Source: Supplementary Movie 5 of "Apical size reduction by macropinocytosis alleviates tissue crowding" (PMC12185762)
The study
The authors film the developing Xenopus epidermis and study circular actin ruffles and macropinocytosis (uptake of medium and membrane into large vesicles) at the apical cell surface, and ask whether the mechanical state of the tissue affects them.

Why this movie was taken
It shows one of two culture conditions made from the same tissue. Ectoderm (animal cap) was cut from stage 10 embryos expressing fluorescent Lifeact and either left to round up into a 3D organoid (filmed separately) or plated on fibronectin-coated glass, where it adheres and spreads as a 2D explant. From earlier work, cells in such explants are considered to be under higher tensile stress. This movie is the explant, with no drug, imaged when reference embryos reached stage 34. Single panel, confocal, greyscale: Lifeact labels filamentous actin. One frame every 2 min, with a printed clock from 0 to 30 min. No scale bar is visible in the frames supplied.

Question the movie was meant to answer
What does actin do at the surface and borders of cells in a spread explant over half an hour, and do ruffles appear, where and how often?

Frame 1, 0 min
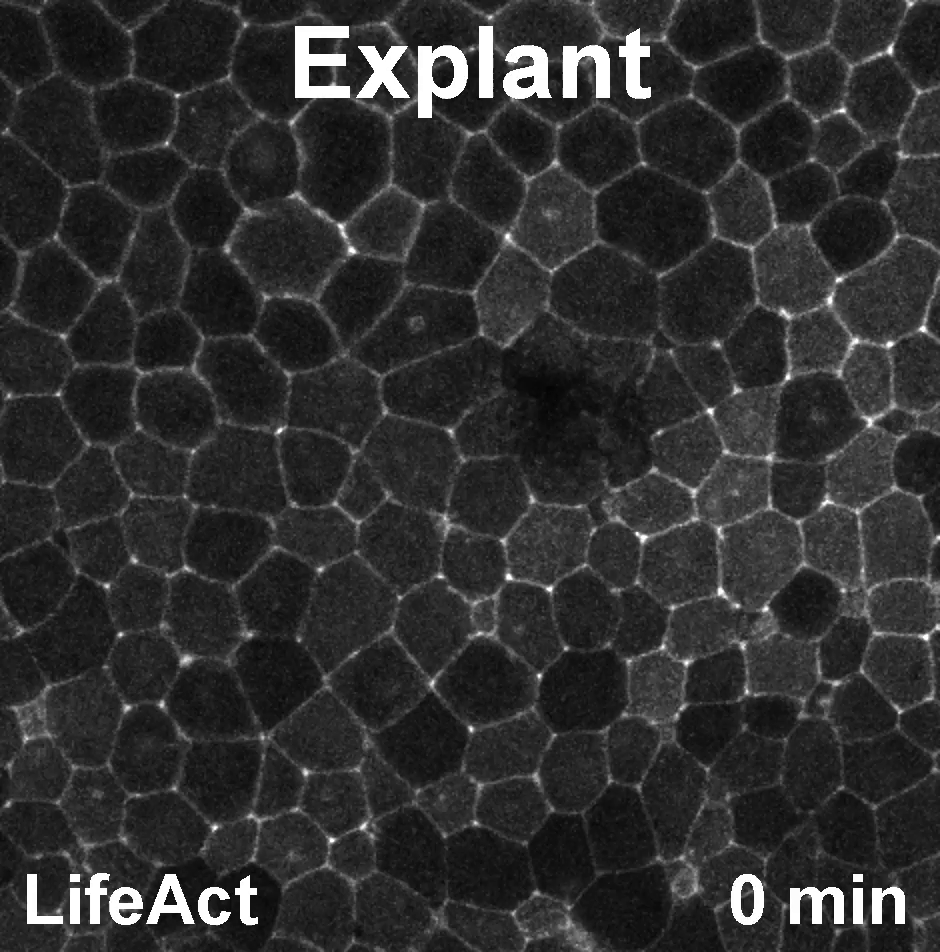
The surface cells of this explant form a continuous epithelium, sealed to one another by junctions that are lined and tensioned by actomyosin. In Xenopus epidermis most surface cells are mucus-secreting goblet cells, with smaller multiciliated cells, ionocytes and secretory cells inserted from below. Beneath each free apical membrane lies a thin actin cortex. Circular ruffles arise when this cortex pushes up a ring of membrane that can close over medium and internalise it as a macropinosome, removing apical membrane as well. Stretch and membrane tension generally oppose such folding, so the spread explant tests whether cells thought to be under higher tension still ruffle.

At the start, the sheet looks intact and quiet. Lifeact is concentrated in fairly straight borders and brightest at many vertices where three or more cells meet, consistent with junctions under load, though shape alone does not measure tension. Most apical faces carry only diffuse, weak actin; differences between cells could reflect uneven Lifeact expression or cortical density. Small, actin-rich cells wedged at vertices are probably intercalating or specialised types. A few cells have a faint central spot, one a tiny ring, which could be a small ruffle or a stable apical structure; only its lifetime will tell. Actin in the dark central patch cannot be judged, probably because it is obscured or out of focus.

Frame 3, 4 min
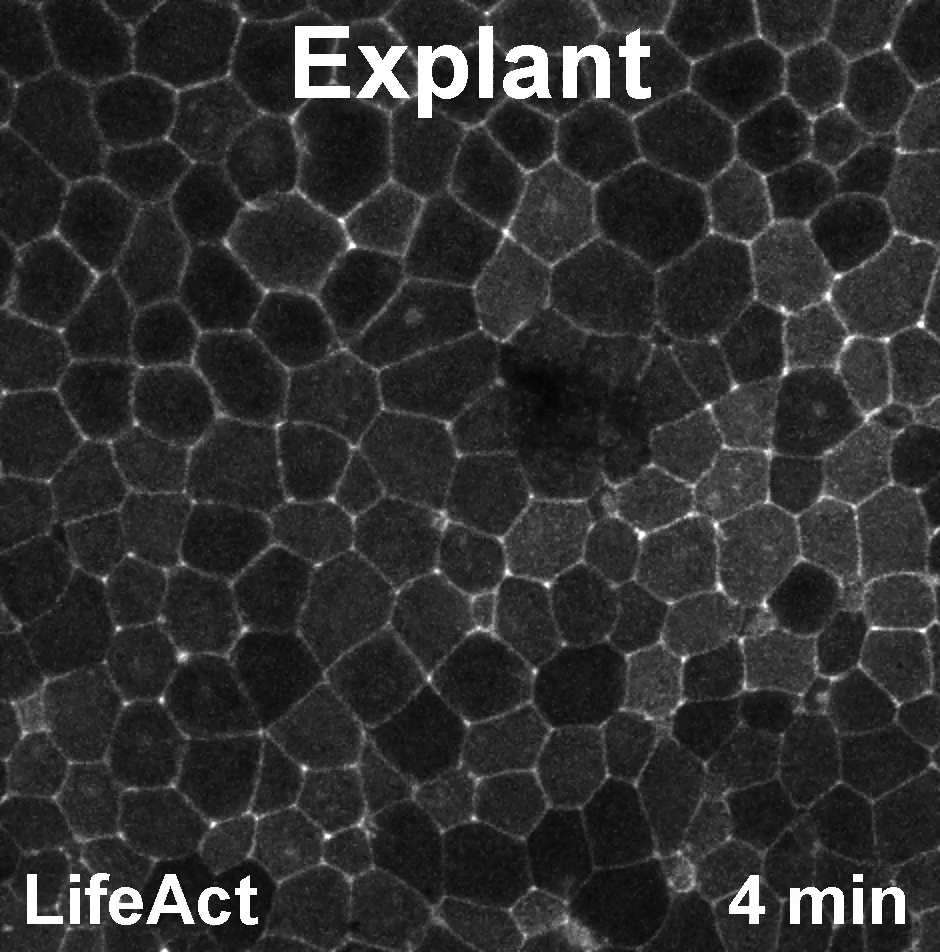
The epithelium is holding steady. Over these 4 min its cells keep the same neighbours and nearly the same outlines, and no new broad actin ring rises on any apical face that can be judged. F-actin stays concentrated at the borders and many of the same vertices. Actin filaments usually turn over within a minute or so, so this constancy probably reflects balanced assembly and disassembly within a stable junctional scaffold rather than static filaments.

The tiny ring in the cell beside the dark patch persists at 2 min and looks more like a filled spot by 4 min, without having widened. This could be a small ruffle closing or a stable apical structure passing slightly through focus, and no vesicle is seen entering the cell. Faint central spots in a few other cells also persist, which argues against very brief events. Scarce ruffling would fit high tension opposing membrane folding, but 4 min is too short to establish its frequency.

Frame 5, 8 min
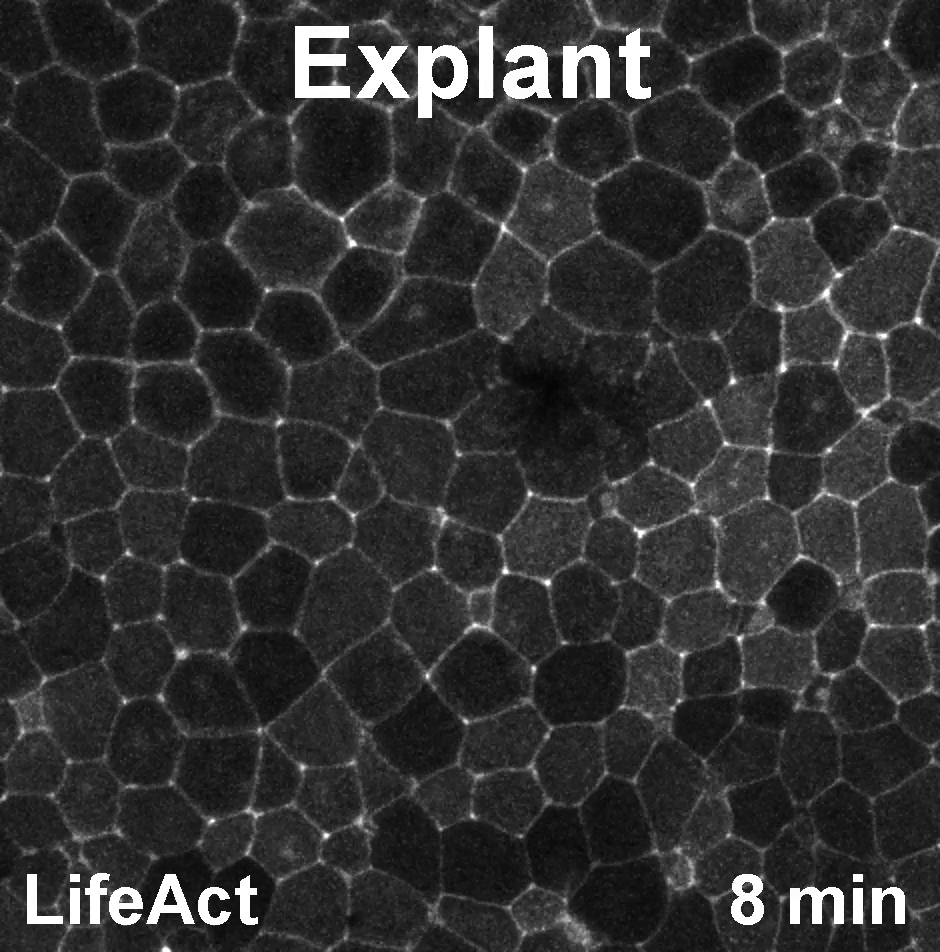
A whole group of neighbouring cells now assembles apical actin together, while the rest of the sheet stays quiet. Nothing has changed at 6 min, but by 8 min Lifeact has risen across the apical faces of many cells in a band along the sheet's upper edge: 14 of 34 measurable cells there brighten by more than 8%, against 1 of 98 elsewhere. The strongest is a small cell near the edge, with clustered puncta and a signal up by about 80%; a second small cell nearby gains a central patch, and a cell beside a very bright vertex brightens more diffusely.

Some responders also change shape. A rounded dark cell in this group turns angular and smaller, which suggests that the new actin is contractile. Focus alone is unlikely, because strongly and weakly responding cells lie side by side. In Xenopus gastrulae, wounding sends a fast wave of calcium and apical F-actin from cell to cell (PMC10918254), so a shared signal such as calcium or extracellular ATP could be acting here, but neither is reported and no wound is visible. No cell forms a closed ring.

The spot in the cell beside the dark patch looks ring-like at 6 min and is still present at 8 min, which favours a longer-lived apical structure over a closing ruffle.

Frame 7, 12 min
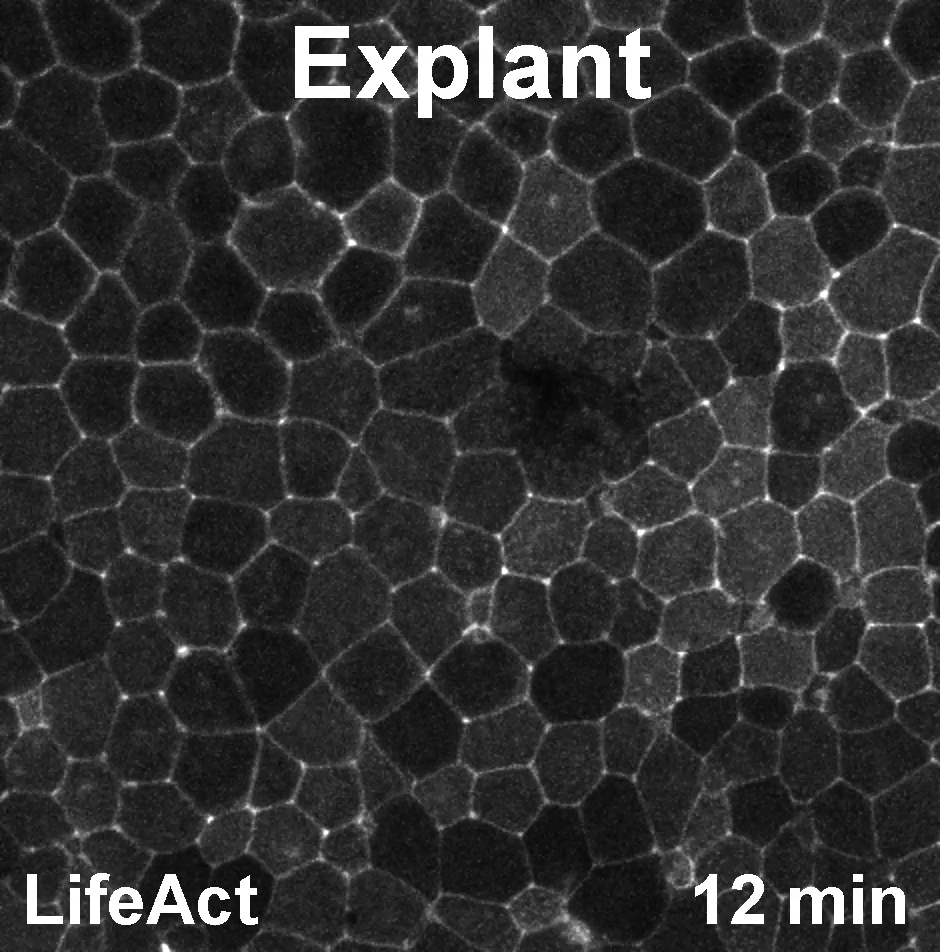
The group of cells along the upper edge contracts slightly and then takes its apical actin apart again. At 10 min the response is still strong, and some cells, including several further left, reach their peak only now. Responding cells have lost about 5% of their apical area since 6 min (median); seven of 18 shrink by more than 8%, while none of the 114 other followed cells does. Actin along their borders also rises. By 12 min most apical faces are back near their starting level, a couple of small cells lag behind, and areas are largely recovering.

This is therefore a brief, shared medial and junctional actin pulse with weak contraction, lasting about 4 min, rather than separate bursts in a few cells. Contractions triggered in Xenopus epithelium by cell lysate or extracellular ATP are similarly short and need actomyosin (PMC12516192); what triggered this one is not shown. No closed ring or vesicle appears, so the pulse did not become ruffling.

The spot in the cell beside the dark patch brightens at 10 min and is hook-like at 12 min without widening, which further favours a stable apical structure. By 12 min, actin also thickens at the junction beneath a small wedged cell, perhaps junctional remodelling or a small protrusion.

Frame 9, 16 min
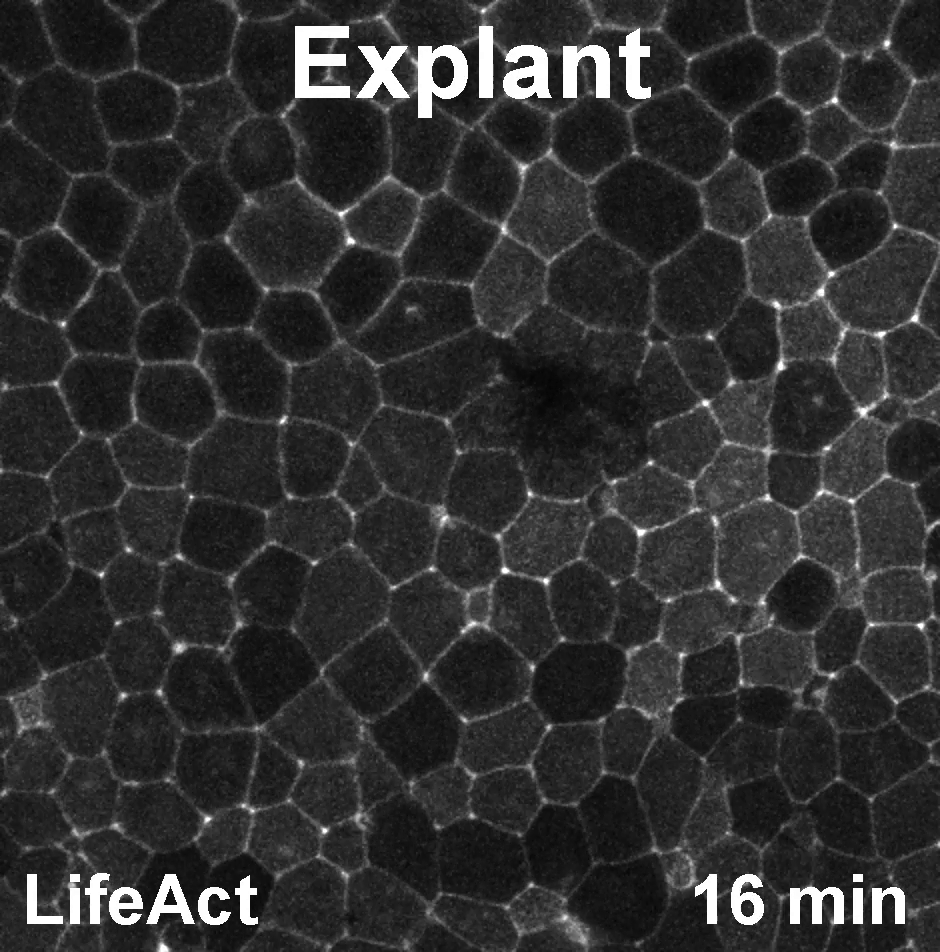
The epithelium keeps its junctional scaffold and neighbours, and the cells along its upper edge stay at their resting apical actin level after the shared pulse. The main change is that a longer-lived structure comes apart. The cell above the dark patch has carried a compact central spot since the start, fainter at 4 to 6 min and clear again from 8 to 14 min; at 14 min it looks slightly broader, and by 16 min its signal has halved and it is barely distinct. It could be a small apical structure that disassembled or was taken in, but no vesicle is visible to show uptake. A focus change alone is less likely, because the cell's borders stay sharp and the spot in the cell beside the dark patch is brighter, now hook-shaped. In the dark cell on the other side of the patch, the spot present since the start condenses and sharpens by 16 min.

The actin that thickened beneath the small wedged cell is mostly gone by 14 min, so that was probably a brief junctional or protrusive burst. No broad circular ruffle appears.

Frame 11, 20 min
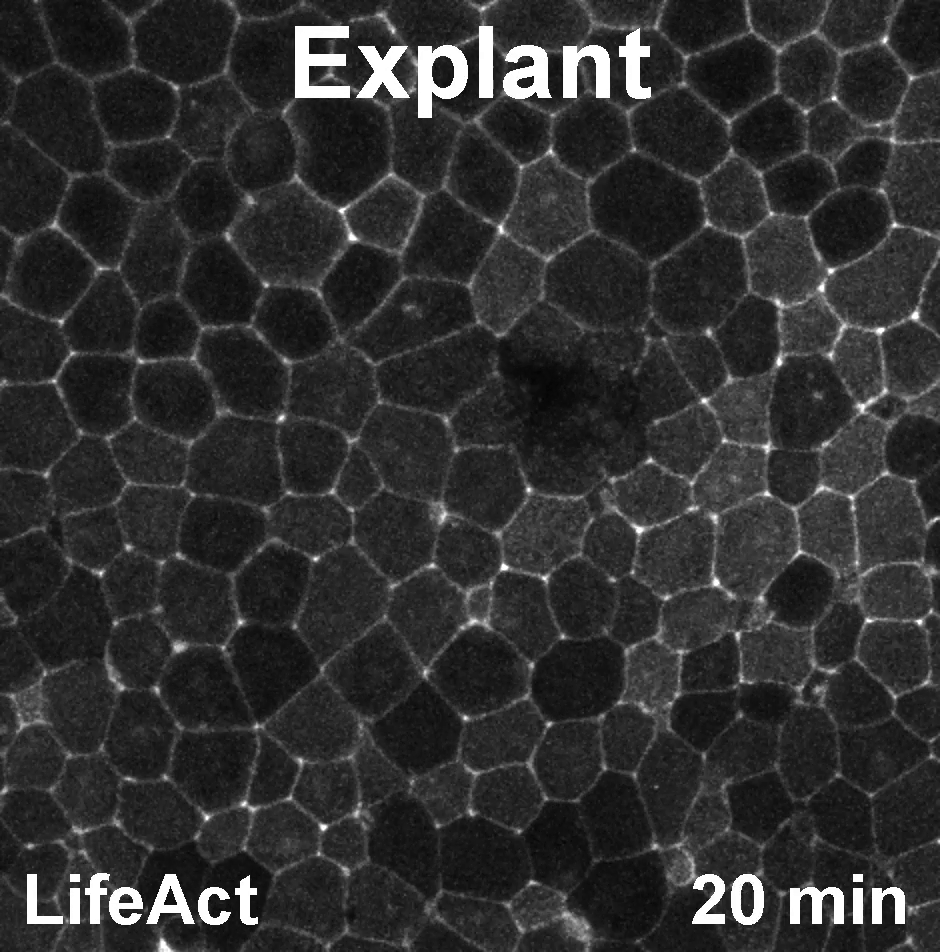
The explant keeps its junctional scaffold and neighbours, while actin activity is confined to small spots and one junction. At 20 min, actin thickens sharply along part of a single junction in the left half of the sheet, and the small cell bordering it rounds up at that side; nothing comparable was there at 18 min. It is probably a local burst of junctional actomyosin, although a repair of strained adhesion would look similar. In a dark cell further up the left side, a soft apical patch appears at 18 min and has mostly faded by 20 min, too small and brief to call a ruffle.

In the darker cell across the dark patch, the spot that sharpened by 16 min remains a compact focus through 20 min without widening, as a durable apical structure would. A brighter cell just below it has carried a central punctum since the start, which flares at 18 min and returns to its usual level by 20 min. The spot in the cell beside the patch is dimmer than at 16 min but still present. Cells therefore remodel apical actin locally, but none raises a broad circular ruffle. This fits tension limiting membrane folding, though this movie alone cannot show that tension is the cause.

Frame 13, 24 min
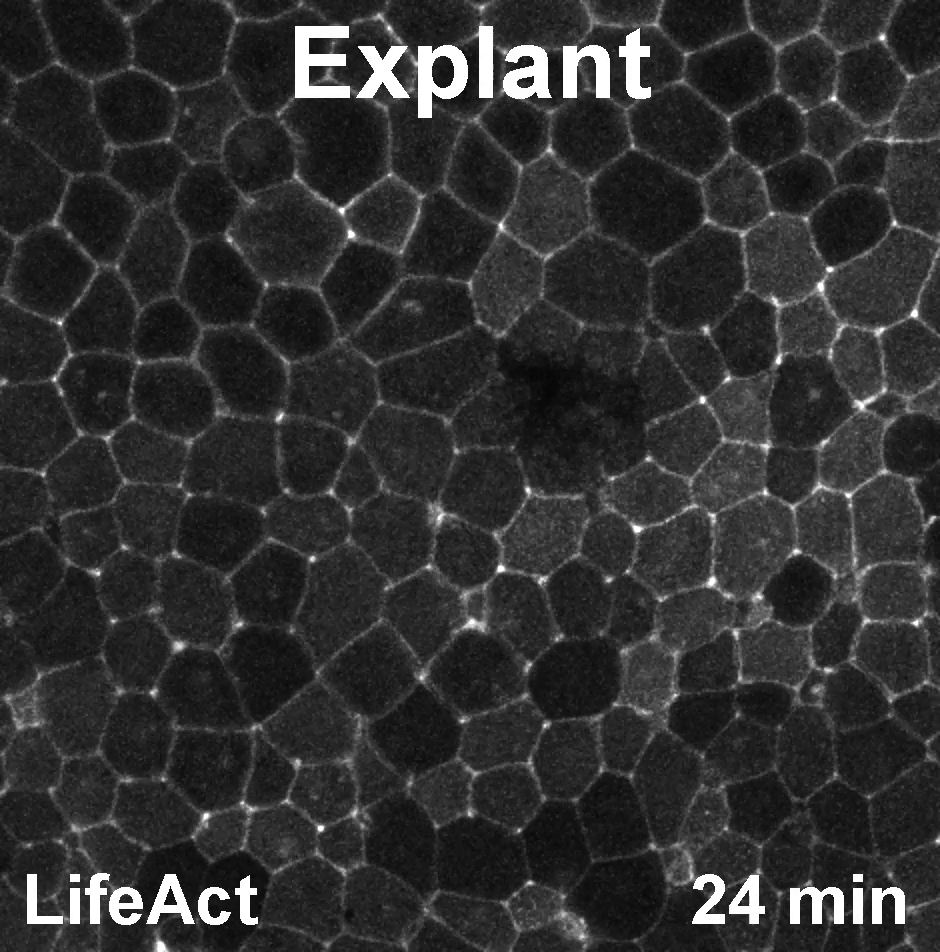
The epithelium still holds its neighbours and junctional scaffold, and its cells again assemble actin only in small, local patches. The junction on the left that flared at 20 min is back to normal by 22 min, so that burst lasted less than about 4 min. In the dark cell on the left side of the sheet that showed a soft patch at 18 min, a compact punctum with a fainter speck beside it is present at 24 min but was not evident at 22 min, so this cell assembles apical actin repeatedly, at slightly different places. A fainter spot also appears in a paler cell nearby. Either could be a cortical actin burst or the start of a tiny ruffle.

The two long-lived spots flanking the dark patch persist without expanding, the one in the darker cell now fainter, which again suits durable apical structures. Beneath the small wedged cell that did this at 12 min, junctional actin climbs from 22 min to its highest level yet at 24 min. Recurrence there suggests pulsed junctional contraction or remodelling, though the cell's outline changes too little to show constriction. No broad circular ruffle is seen.

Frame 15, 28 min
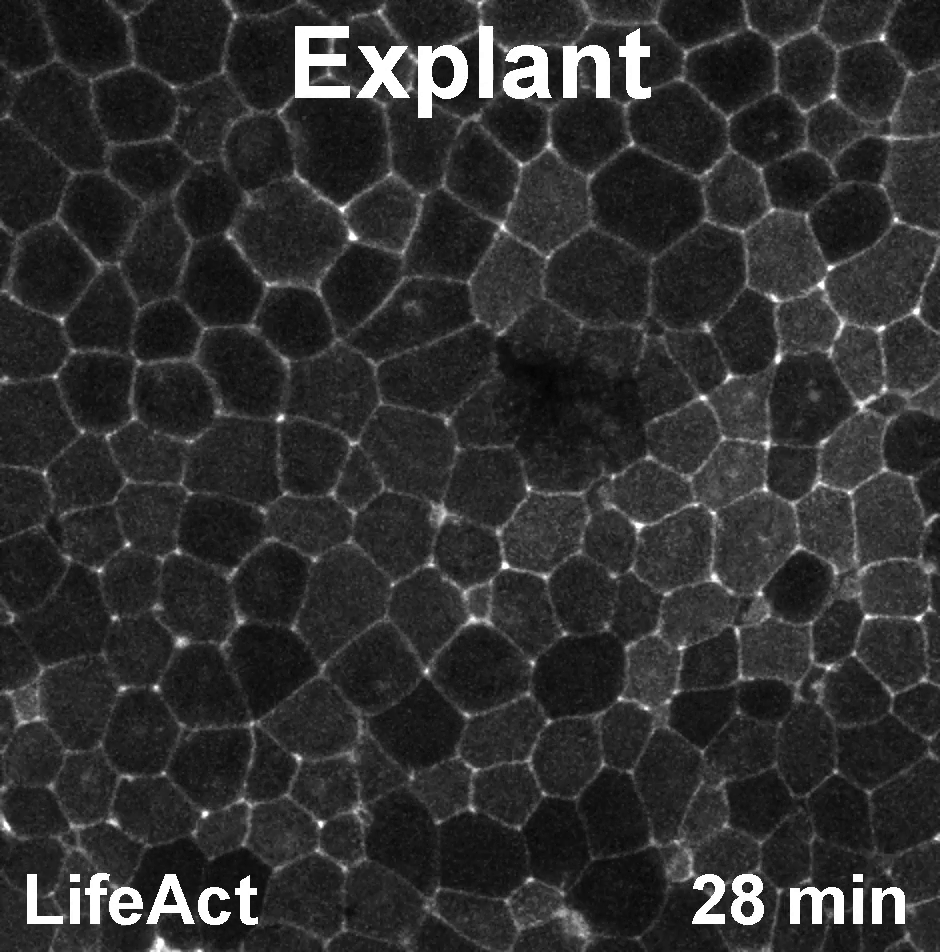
The surface cells are still switching small apical actin patches on and off without building a large ruffle. In the dark cell on the left side of the sheet, the punctum that formed by 24 min is weaker and more diffuse at 26 min and gone by 28 min, never having formed a ring. It was therefore probably a cortical actin burst lasting a few minutes, although a very small ruffle that collapsed or closed remains possible.

As it fades, a small dark cell near the upper edge assembles a cluster of puncta by 26 min, which dwindles to a faint central spot by 28 min. A weak, diffuse patch also gathers in a cell below the dark patch. Because these cells act at different times while their neighbours stay quiet, these late bursts are probably controlled cell by cell, unlike the shared pulse at 8 to 10 min. The two long-lived spots persist. The junctional actin beneath the wedged cell has fallen back from its 24 min peak by 26 min, so that rise too was short. Cell outlines and neighbours hold, so these bursts exert little visible constriction.

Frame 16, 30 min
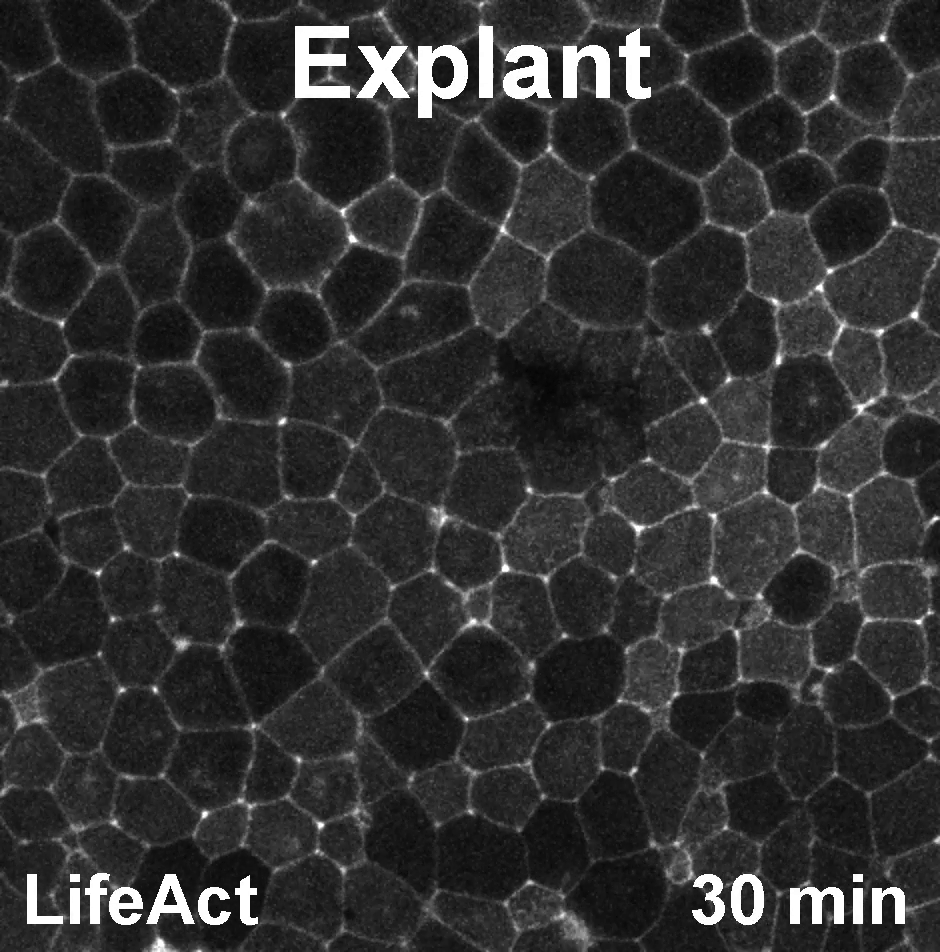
The surface cells end the half hour much as they began it, with the same neighbours, an intact junctional scaffold and no broad circular ruffle. The small dark cell near the upper edge has lost its compact spot and keeps only a faint haze of central actin, and the patch in the cell below the dark patch has dispersed, so both were short-lived assemblies. A faint mottled patch appears in a dark cell lower on the left, raising its apical signal by about a tenth, too weak to call a new ruffle. The long-lived spots on both sides of the dark patch remain. Junctional actin beneath the wedged cell stays well below its 24 min peak but above its level at the start.

Actin in this explant therefore mainly sustains cell borders and vertices, with one shared, weakly contractile pulse along the upper edge at 8 to 10 min and a few scattered apical bursts. In an intact embryo filmed for the same study, one ruffle took several minutes to open and close, so ruffles like that would not slip between 2 min frames; tiny or faster ones could. High tension probably opposes larger membrane folding, but nothing here measures it.

